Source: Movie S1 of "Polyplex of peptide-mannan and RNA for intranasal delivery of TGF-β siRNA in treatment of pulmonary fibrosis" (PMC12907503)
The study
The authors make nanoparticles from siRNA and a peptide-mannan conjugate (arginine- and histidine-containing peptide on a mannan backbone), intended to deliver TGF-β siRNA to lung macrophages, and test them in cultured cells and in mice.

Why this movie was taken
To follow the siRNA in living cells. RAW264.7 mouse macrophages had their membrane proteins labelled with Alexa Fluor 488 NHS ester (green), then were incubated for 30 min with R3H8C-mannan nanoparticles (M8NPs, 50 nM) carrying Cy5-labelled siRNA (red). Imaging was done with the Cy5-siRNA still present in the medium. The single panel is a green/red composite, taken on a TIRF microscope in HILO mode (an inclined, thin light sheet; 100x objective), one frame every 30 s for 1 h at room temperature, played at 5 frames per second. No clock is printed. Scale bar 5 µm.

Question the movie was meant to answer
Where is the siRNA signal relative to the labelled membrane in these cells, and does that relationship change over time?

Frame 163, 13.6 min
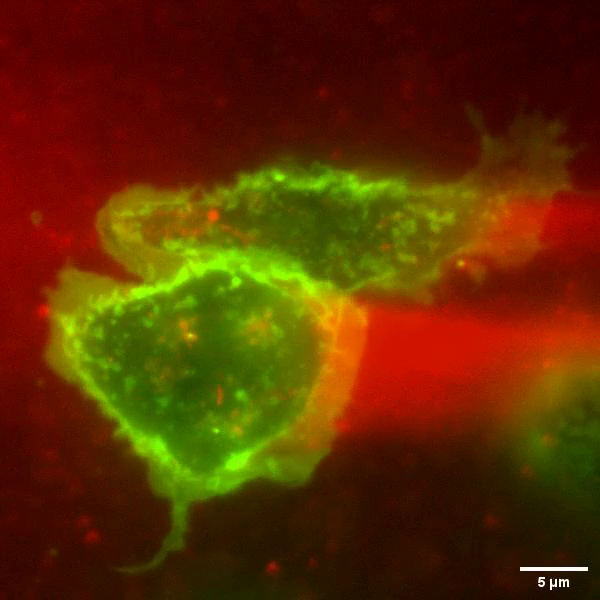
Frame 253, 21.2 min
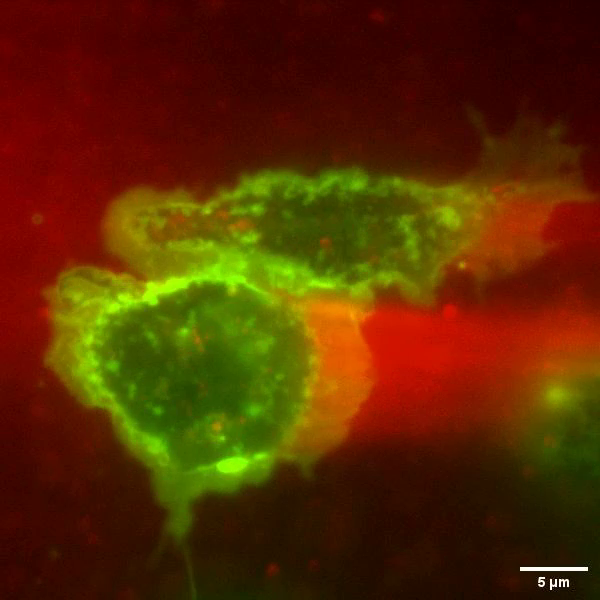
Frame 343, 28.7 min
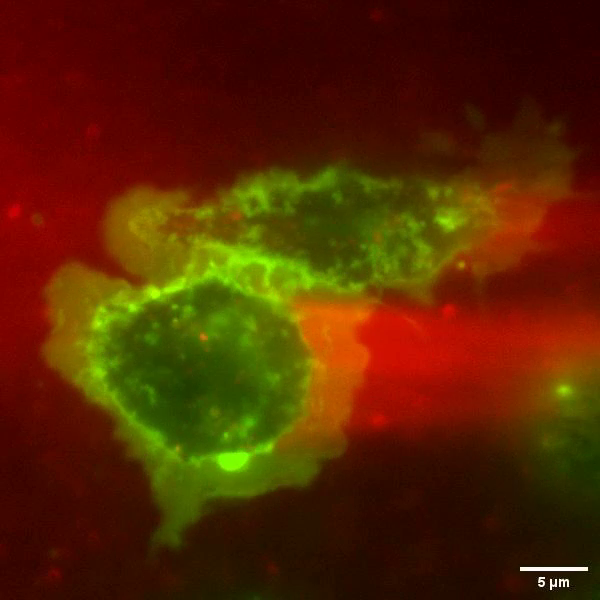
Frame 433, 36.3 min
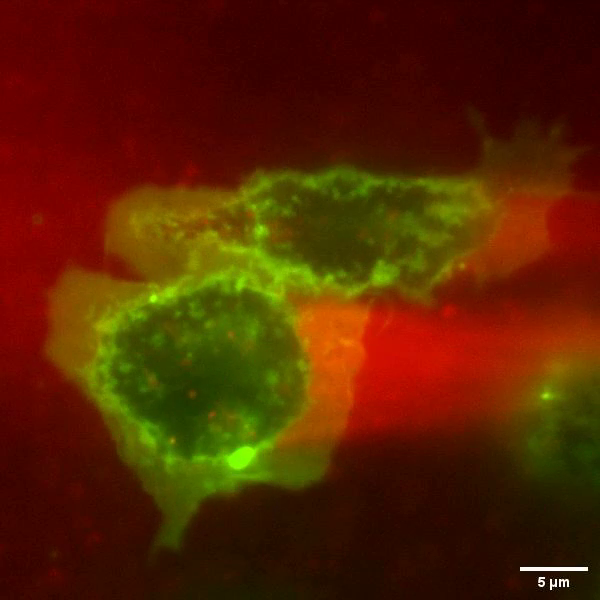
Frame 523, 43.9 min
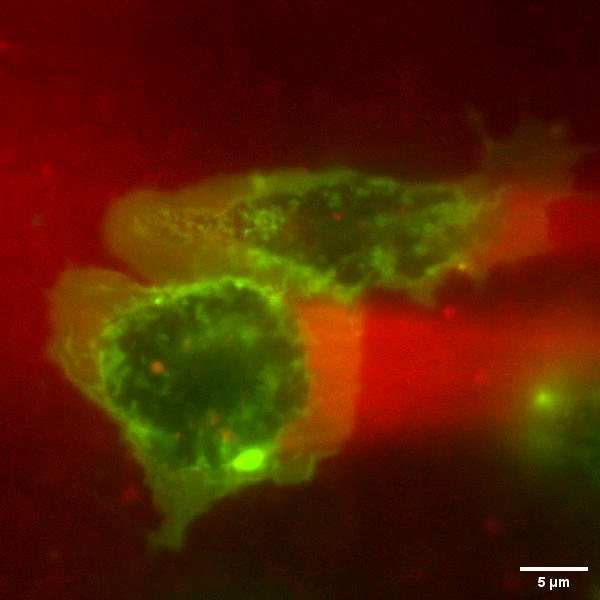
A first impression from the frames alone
A dense reservoir of labelled surface protein persists about 34 min, then empties within about a minute, leaving a thickened rim. Frames: a very bright, Cy5-poor body about 2 µm long builds from about 13.6-14 min among folds of a new lamella. It stays at the same part of the rim, tilts and bulges, and is still bright at 48.0 min. It is gone by about 48.4 min. At 49.7 and 51.4 min a brighter strip lies along the same rim. Intense small labelled spots sit just inside it at 42.8 and 46.2 min. Inference: the strip fits folded membrane or a retained bleb flattening back into the surface better than a particle floating away, and the inner spots could be pieces being internalised. The background does not predict it, and its loss shortly precedes the inward movement of the thick cell body. Alternatives are debris stuck to the surface, or movement out of the thin sheet.

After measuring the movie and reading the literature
Bright membrane lump on a macrophage rim fades
In one macrophage, one very bright lump of labelled cell surface grows out of an existing ridge, stays at the rim for about 34 minutes while shrinking and swelling, and fades over about three minutes, and the single imaging plane does not show where its signal goes.

The decisive test went against the reader's interpretation: if the bright body had emptied into the rim beside it, the neighbourhood should have gained about 6% relative to the rest of the cell; it lost 6.5% (ordinary SD 4.9%). Tests that could identify the body, a z-stack, unclipped data, actin or lipid markers and a cell without nanoparticles, cannot be run on this file. This is one event in one cell.

What is seen is nevertheless real. A lump about 2-4 µm long and far brighter than the rim beside it lasts from about 13 to 48 min. Of 71 tracked bright patches it is the longest lived; the next four, lasting 23-34 detections, sit along the upper rim or cell-cell border. It does not visibly arrive. At 11.6 min part of an existing ridge brightens and then swells in place while the lamella next to it folds. I therefore favour membrane of the cell itself, a knot of folds or collapsed ruffle, at about 65%; this identity is inferred.

It is not a steady store. Its clipped signal falls by more than half from 34 to 40 min, recovers by 45.4 min and then fades over about three minutes, with the last 30 s step completing the loss.

The rim evidence is mixed. The right arm rises during the fade, from 1.56 to 1.74 of cell brightness, as the body moves toward it, and a strip farther right keeps rising slowly. The left arm falls, and the strip touching the body drops. The bright strip seen afterwards may simply be the ridge on which the lump sat.

Where the signal goes is open. Spread over the whole cell would be invisible to the near/far test. Total cell signal falls 6.1% across the loss, more than the usual 2.5%, which leans toward label leaving the sheet, and both cells lose a little sharpness early in the fade. Against this, sharpness partly recovers while the body still fades, and the haze above the body falls rather than rises. A spot moving about 0.5 µm away from the body as the fade begins might be internalised membrane, but similar spots appear at other times. Exclusion of siRNA cannot be judged, because red equals the expected green leakage.

The paper does not mention the event: Fig. 3 covers only 4-6 min, and neither text nor supplement treats surface folds. Stalled and collapsing cups in RAW264 cells are the nearest published relative. What remains new is one unusually long-lived example.

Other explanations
1. The reader's reading, a store flattening into and thickening the adjacent rim: about 7%, counted within the 25% for flattening. For: the right arm rises during the fade (1.56 to 1.74) and a strip farther right keeps rising. Against: the near zone as a whole falls instead of gaining, the bleach-corrected surround is net -31.9k, and the left arm falls.
2. Flattening with spread over the whole cell: not excluded. Injecting the lost signal over the whole cell leaves the near/far ratio unchanged (-6.5% either way). The extra fall of total cell signal speaks against it, but clipping hides the body's true share.
3. Upward or inward movement out of the sheet, perhaps with a small focus change: about 40%, evidence above.
4. Debris or a dye-filled fragment, about 20%. Against: growth from a ridge without arrival. For: compact and filled, 34 min attachment, abrupt end. No departed body was found among bright objects in the frames after the loss, but a piece leaving upward would not be seen.
5. Large labelled endocytic compartment, about 12%. A bright spot lies at the body's upper left at 45.4 min, as the fade begins, and moves about 6 px (0.5 µm) away by 46.4 min. That could be a piece budding inward; similar spots occur when no fade follows.
6. Pure display artefact, about 3%: the loss is also seen in unclipped pixels.

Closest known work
Nearest: PMC8203412 (opened, passages). In RAW264 cells, persistent Rac1 activation (blue light on a photoactivatable Rac1) stalls membrane cups, and many cups collapse without making a macropinosome. Same: cell line, ruffle-derived structures that persist and vanish. Differs: a Rac1 tool, bubble-like cups. Left as new: only one compact body's roughly 34 min life at one rim.
PMC8355319 (opened, passages): macrophage ruffles, RAW264.7 included, in 3D; with PI3K inhibited, spherical structures collapse back into the surface. Differs: no long-held single body in the passages read.
PMC3728925 (opened, passages): spreading epithelial cells use up membrane folds and blebs; blebs vanish 30-40 min after seeding. Differs: whole-cell mechanics.
PMC6471475 (opened, passages): neutrophil surface wrinkles as an ezrin-held reservoir. Differs: much smaller structures.
PMC11006906 (opened, passages): Rab10 tubular surface-connected reservoirs. Differs: inward tubules.
PMC5454083 (not opened; search listing only): GnRH-induced blebbing lasting at least 90 min in another cell type.

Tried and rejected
CORRECTIONS to my first version: I wrote that the right arm rose before the fade and the left arm was flat. In fact part of the right rise is during the fade and the left arm falls during it. I wrote that the surround brightened less than at most times; one of seven other comparison times (frame 104, 7.2k) was lower than the loss (9.5k). I called the haze support for leaving the sheet; measured, it falls. I said inner spots were unrelated; one moves away from the body as the fade begins.
OTHER: first measuring window clipped the body, redone. The fixed-punctum focus check failed because the peak finder jumped. The unclipped halo below the body falls from 1.68 (45.4 min) to 1.40 (46.9) but is 1.49 after the loss at 48.4, so it is not a clean proxy. The comparison window for a check was chosen at the known loss; the near/far fall is about 1.3 SD and is not itself significant. Ray tracing of cell contraction jumped between edges, so the claim that loss precedes inward movement is unproven; the left edge seems to move in earlier.

